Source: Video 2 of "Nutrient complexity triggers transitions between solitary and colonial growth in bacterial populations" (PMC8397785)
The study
The authors grow the aquatic bacterium C. crescentus on either the polysaccharide xylan or its constituent monosaccharide xylose, and follow single cells by microfluidics, time-lapse microscopy and image analysis. In this species division is asymmetric, giving a sessile stalked cell and a motile flagellated swarmer cell.

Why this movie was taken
It shows the xylose condition, as the counterpart to a xylan movie. Wild-type strain CB15 cells carry constitutively expressed mKate2 (false-coloured magenta), which marks the cells themselves. One representative chamber (60 × 60 × 0.56 µm, so cells form a monolayer) is fed by diffusion from a flow channel with minimal medium containing 0.05% xylose as sole carbon source, at 30 °C. Cells can attach to the glass surface. Single panel; images every 8 min; a label gives carbon source and time, from 0 h to 17 h. No scale bar is visible.

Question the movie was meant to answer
How do the number, positions and arrangement of the cells in the chamber change over time when xylose is the only carbon source?

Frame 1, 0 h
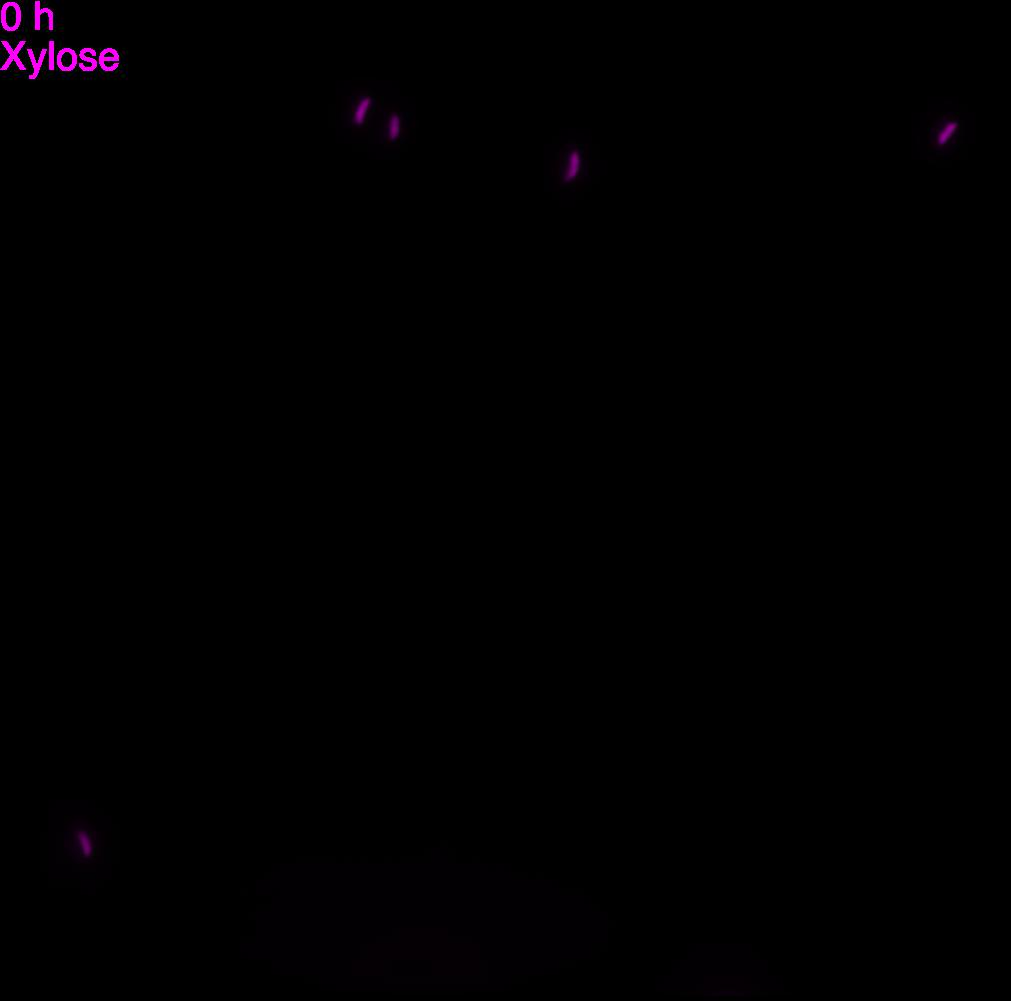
Each curved rod is a single *Caulobacter crescentus* cell, and the chamber begins with only five visible, so nearly all of its surface is uncolonised. Three lie in the same region, two of them within about a cell length or two of each other, while the other two sit alone near opposite sides. The constitutive mKate2 reports where the cell bodies are, not what they are metabolising.

In this species, a stalked cell holds to a surface with an adhesive polar holdfast and divides repeatedly, each time releasing a flagellated swarmer. The swarmer can swim off, or attach and become stalked itself before it replicates its DNA and divides. Local crowding therefore depends on growth rate and on whether daughters stay or leave. One frame cannot tell stalked cells from swarmers, since neither stalk, holdfast nor flagellum is resolved.

Xylose arrives by diffusion as a ready-to-import monomer, which *Caulobacter* is known to oxidise through the Weimberg pathway to α-ketoglutarate. Xylan must first be cut outside the cell, which frees sugars that neighbours could share. With xylose that reason for staying close is absent, and neighbours might simply compete. The experiment asks whether these founders will build clusters or send their progeny across the chamber.

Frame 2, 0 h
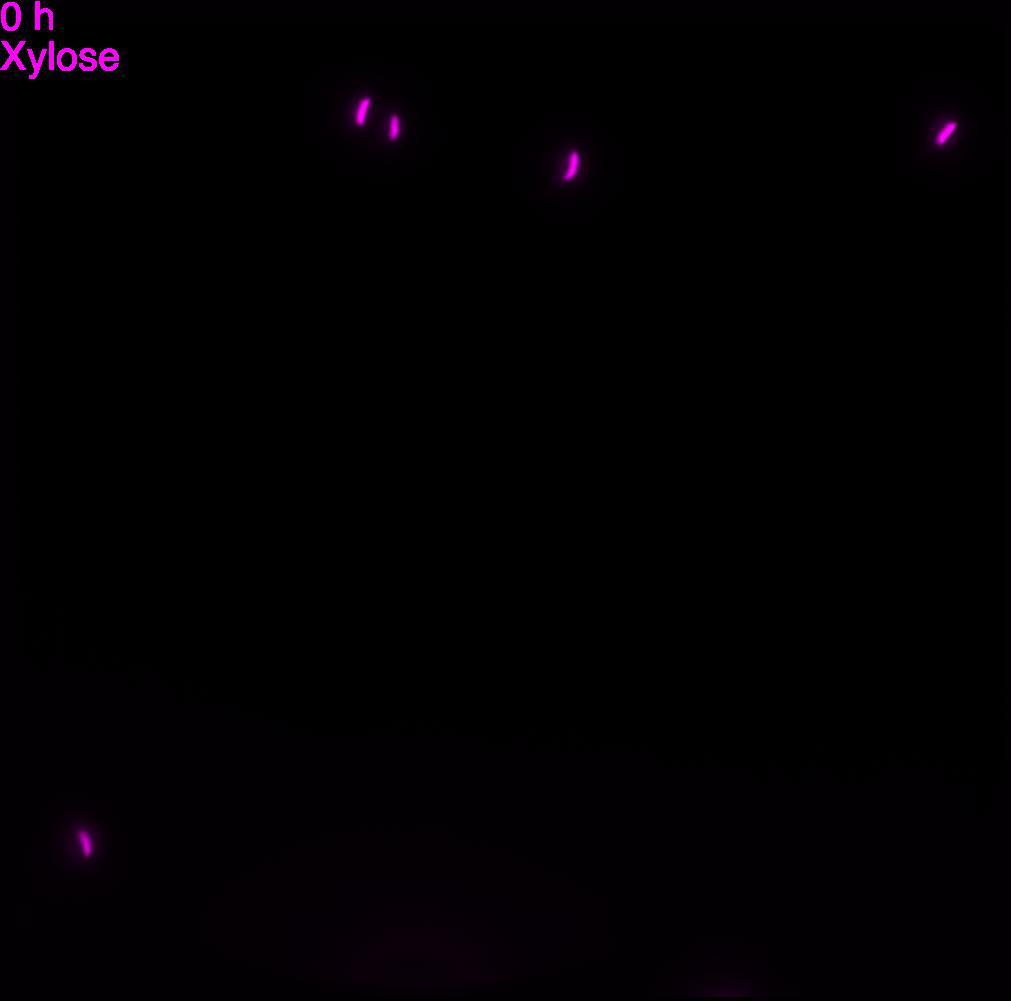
The five founders are all holding their places: each keeps its position and orientation, with no division, arrival or departure. A freely swimming swarmer would be expected to change position between frames, so these cells are probably surface-attached, although the shallow chamber, about as deep as a cell is wide, could also wedge them in place. Immobility alone therefore does not show that they are stalked or have made a holdfast.

The mKate2 signal rises in every cell at once, along with the faint background, which points to a change in focus, exposure or display rather than new protein synthesis. Cell length shows no clear increase. That is unsurprising if little time has passed, because *Caulobacter* in minimal sugar medium typically needs a couple of hours or more per division cycle, and the clock still reads 0 h. Whether daughters stay or leave remains untested.

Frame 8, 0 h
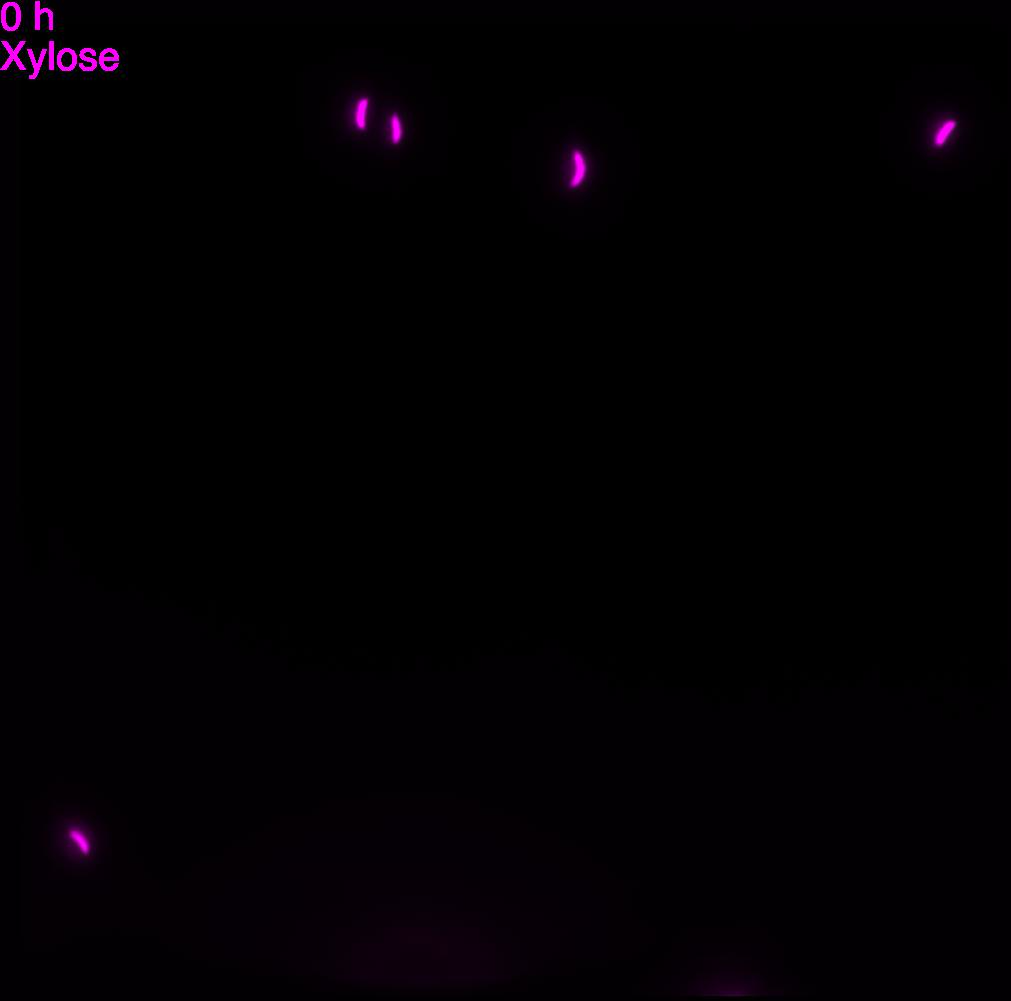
The founders are now growing: over roughly 48 minutes at 8 minutes per frame, most have lengthened slightly, most clearly the solitary curved cell near the pair. None has visibly divided, so they are probably importing xylose and turning it into new envelope and cytoplasm. Brighter mKate2 can make a cell look longer, so the gain of perhaps a tenth to a fifth is approximate. It fits a cycle lasting a few hours.

Two cells also show how they are held. The curved cell rocks back and forth around one end without leaving its spot, and the isolated cell on the far side turns while one pole stays nearly fixed. This weakens the earlier idea that the shallow chamber wedges them in place, at least for these two, and favours attachment at one pole, probably by a holdfast, though none is resolved. The free end could be moved by Brownian motion, weak flow or a flagellum. With no daughters yet, whether they stay or leave is still untested.

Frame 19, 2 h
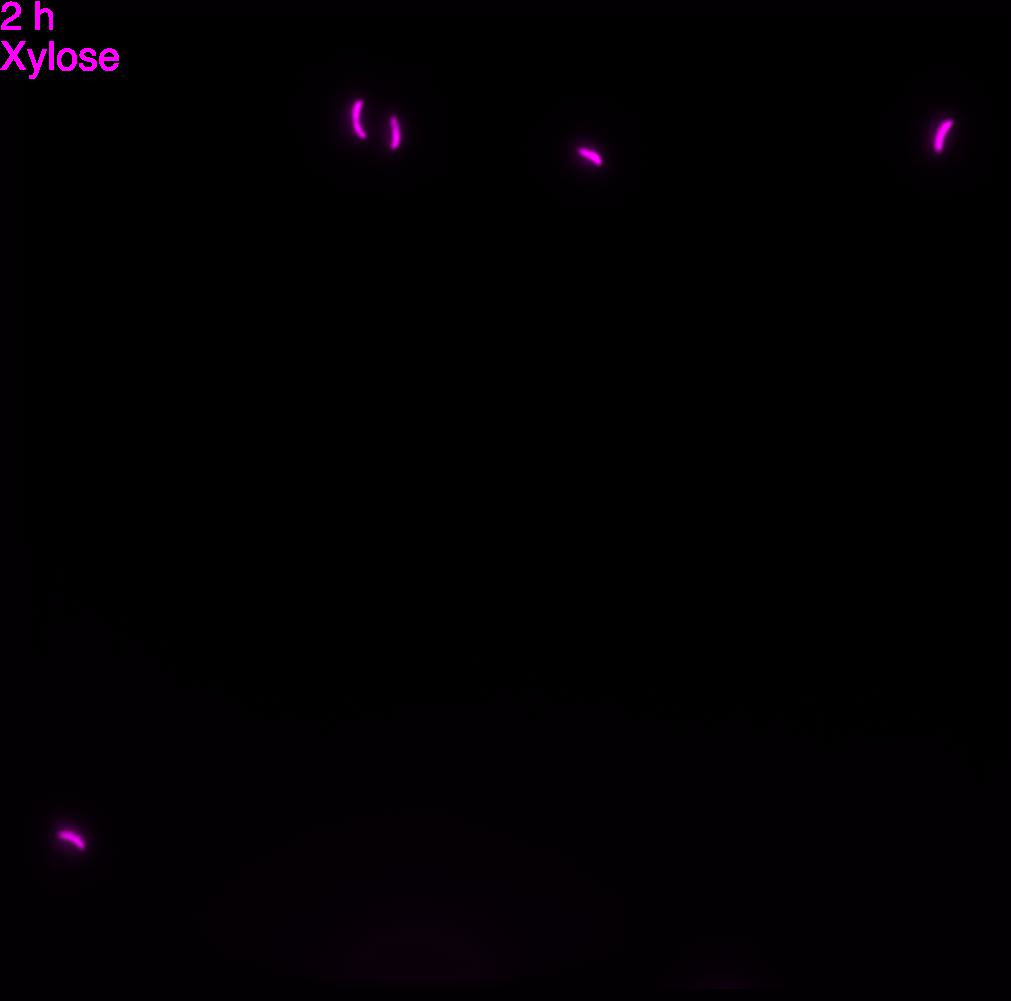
The first founder has divided, and only one daughter has stayed. The solitary curved cell near the pair kept lengthening, kinked and pinched in near its middle, and became two halves with a clear gap. By 2 h, within about 8–16 minutes of that gap appearing, one half had gone. The remaining daughter still has its outer pole at the founder's anchored end, which supports polar attachment and makes it the probable stalked cell. The missing half is probably the swarmer, released once FtsZ-driven constriction and cell separation finished and carried off by its flagellum or by flow.

No new cell has settled elsewhere in the chamber, so that daughter has either left or is moving too fast to be recorded. The count therefore stays at five despite a birth. The other founders have lengthened without clear constriction, most obviously the outer member of the pair, so they are growing but out of step. One departure fits dispersal on xylose but cannot establish it.

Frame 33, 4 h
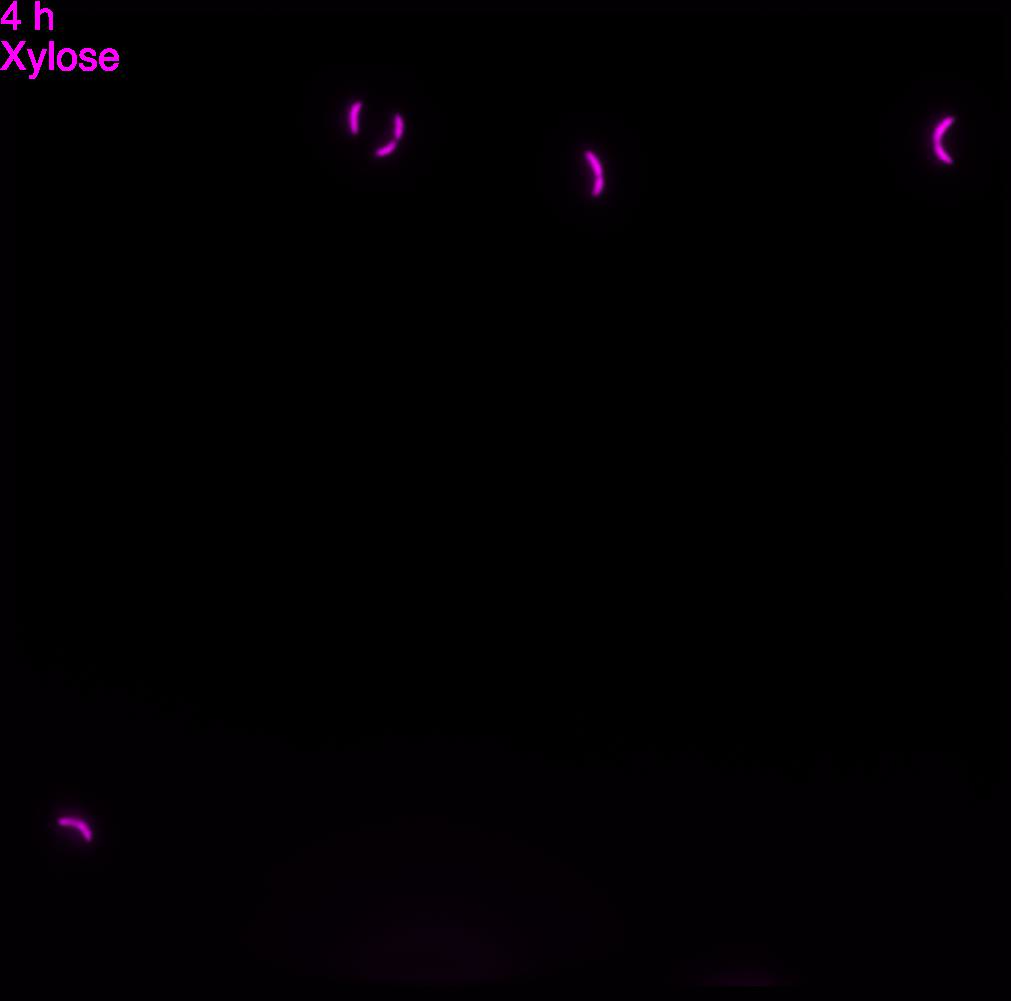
The attached cells are now working as repeated sources of daughters, and the progeny are still leaving. The outer member of the pair pinched in two, and within about two frames its free half had gone; the half at the original outer end stayed. That is the second division with the same outcome, so the loss is less likely to be chance, and a departing swarmer remains the best guess. No new cell has settled.

The daughter retained from the first division paused for perhaps 20–30 minutes, then grew to about 1.7 times its length while swinging around its fixed pole, and is constricting again. It has taken 2 h to get this far without separating, so its first full cycle on the surface will last more than 2 h. Regrowth after so short a lag fits a stalked cell that skips the swarmer phase. Its constriction lies off-centre, leaving the free half shorter, which matches *Caulobacter*'s known asymmetric division and probably reflects FtsZ placement by the MipZ gradient.

The inner pair member is sharply bent at a deep constriction, separated or nearly so. The solitary cells at opposite sides have lengthened, one faintly pinched.

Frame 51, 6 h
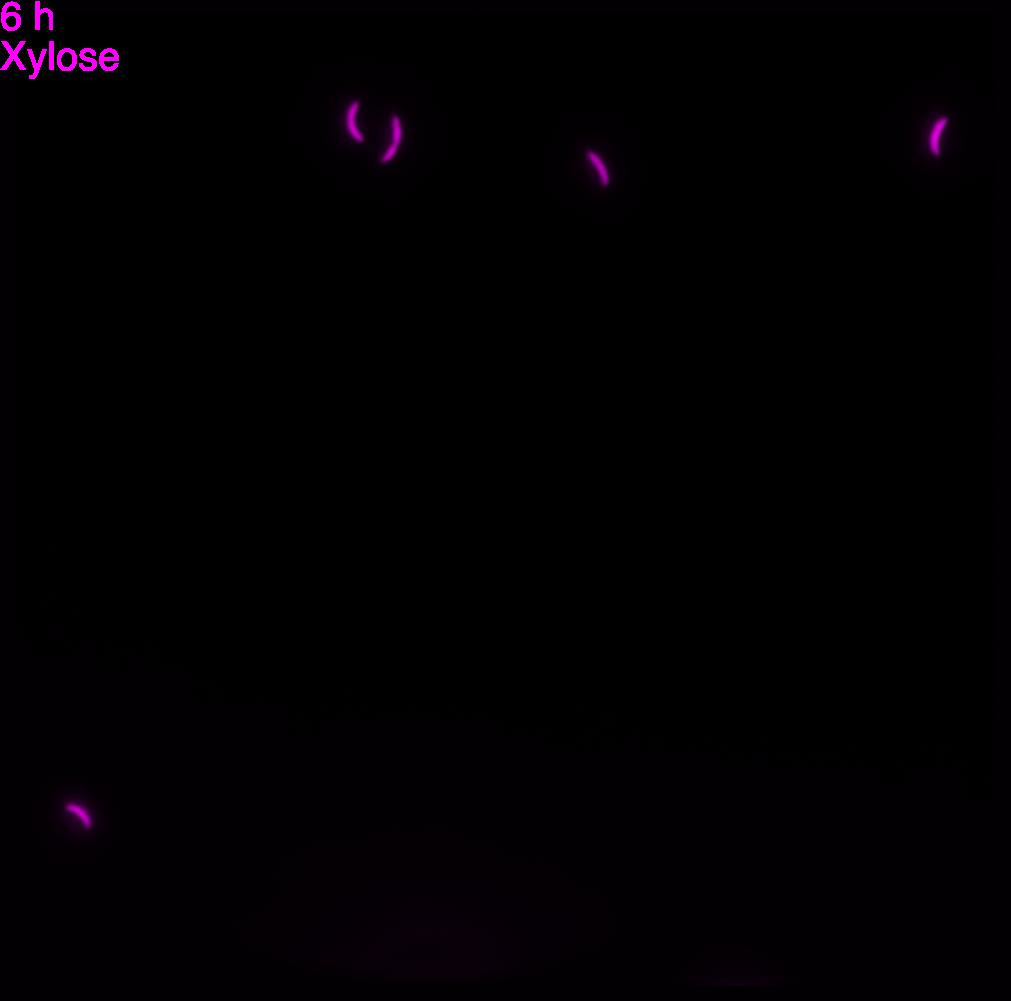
All five founders have now divided, yet the chamber still holds five cells, because each attached cell exports its daughter instead of accumulating progeny. The inner pair member shed its free half first, then the nearer distant cell and, one frame later, the near solitary cell; the other distant cell followed about half an hour after that. By 6 h the near solitary cell, the outer pair member and the nearer distant cell have each shed another, all within about 16 minutes. In the clearest cases the retained half keeps the original anchored pole, so stalked-cell retention with swarmer release is now much better supported than chance detachment.

The near solitary cell went from one release to the next in about 1.6 h, against about 2.7 h for its previous cycle, regrowing, kinking and constricting again. Xylose therefore supports growth that is getting faster; the flat count reflects loss, not starvation. The inner pair member has already lengthened and is pinching again.

No released daughter has visibly settled, even beside its mother. They have probably swum or been carried into the feeding channel, though their exit is not seen.

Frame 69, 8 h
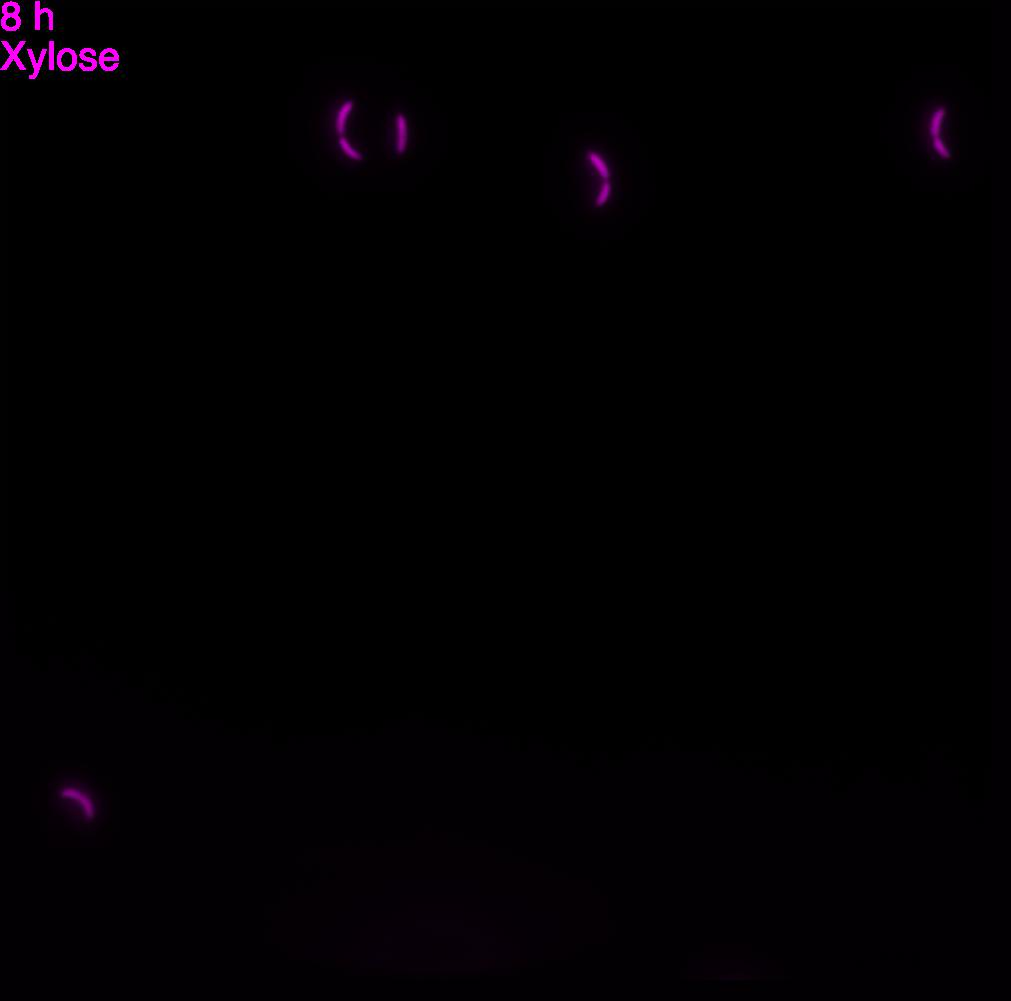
Every attached cell has gone through another round of division, and the chamber still holds only its five lineages. The inner pair member shed two free halves, and each of the other four cells shed one. By 8 h the outer pair member, the near solitary cell and one distant cell are separated or nearly so, with the other half still alongside.

The cells are cycling faster than before. The near solitary cell's successive releases came about 160, 96 and 88 minutes apart, and it now reaches its next deep constriction in little more than an hour. Its fitted elongation doubling time has fallen from about 3.5 h before its first division to about an hour and a half, so the shorter cycles reflect faster growth and not only earlier division; brightness changes make the first value approximate. The nearer distant cell speeds up in the same way. Adaptation to xylose is a likely reason, though nothing here reports metabolism. From other work, most stalked progeny have no G1 phase [PMC11474046], because CtrA, which blocks replication, is destroyed by ClpXP on the stalked side [PMC8865702]. That would let the retained halves regrow almost at once.

At least six daughters were shed and none settled, so birth is balanced by departure even as growth quickens.

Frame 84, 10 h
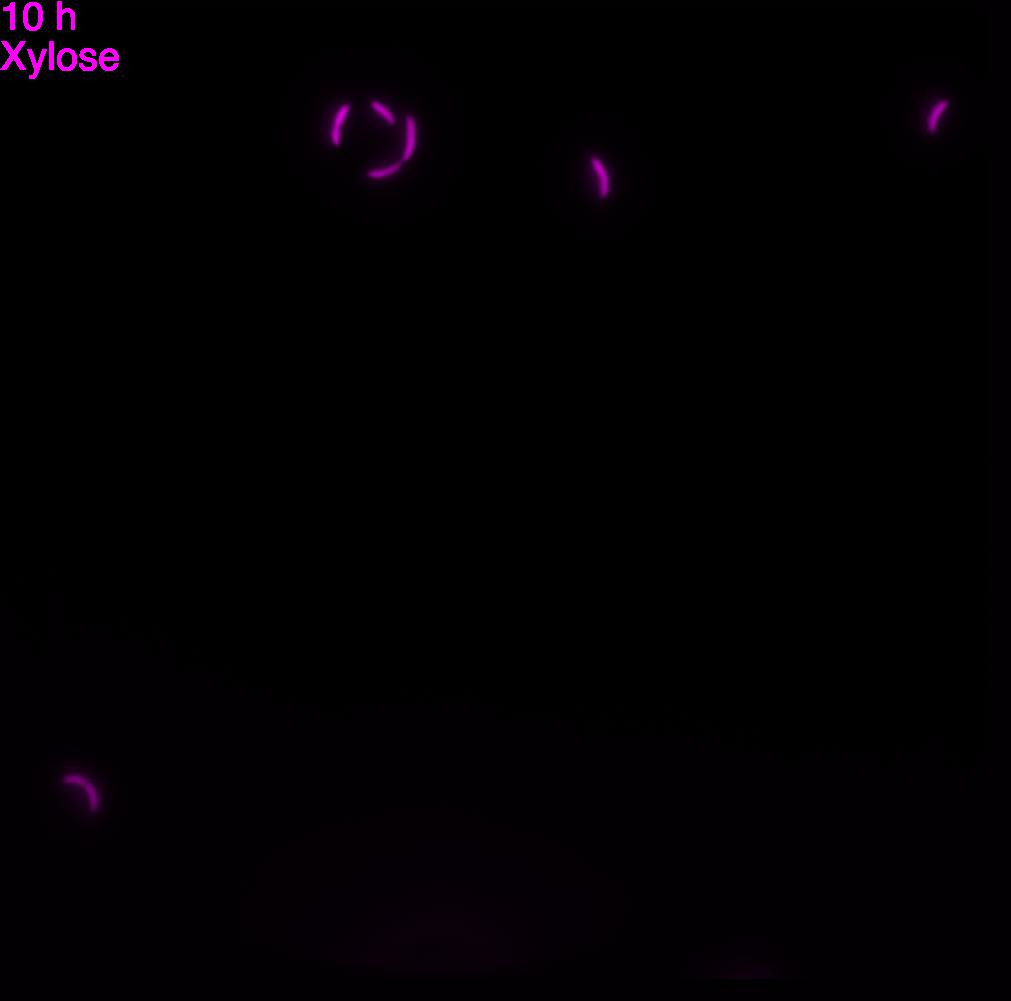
A newcomer has now stayed on the surface, the first exception to the pattern of release and loss. A short cell appears beside one end of the inner pair member just as the outer pair member loses its free half. It is still there at 10 h, so the chamber holds six lineages. The inner cell's own constriction is toward its other end, so the outer cell's daughter is the likeliest source, though a passing swarmer remains possible. In other work, *Caulobacter* swarmers that touch a surface with pili and flagellum can make a holdfast quickly; that probably happened here. The newcomer has not clearly lengthened, as expected if it must still become stalked.

The other free halves still vanish: both distant cells and the near solitary cell each shed at least one more. The near solitary cell regrew, divided and released again in under about an hour and a half, so growth is not slowing. The inner pair member is now separated or nearly so. One settlement slightly offsets dispersal, but does not make a cluster.

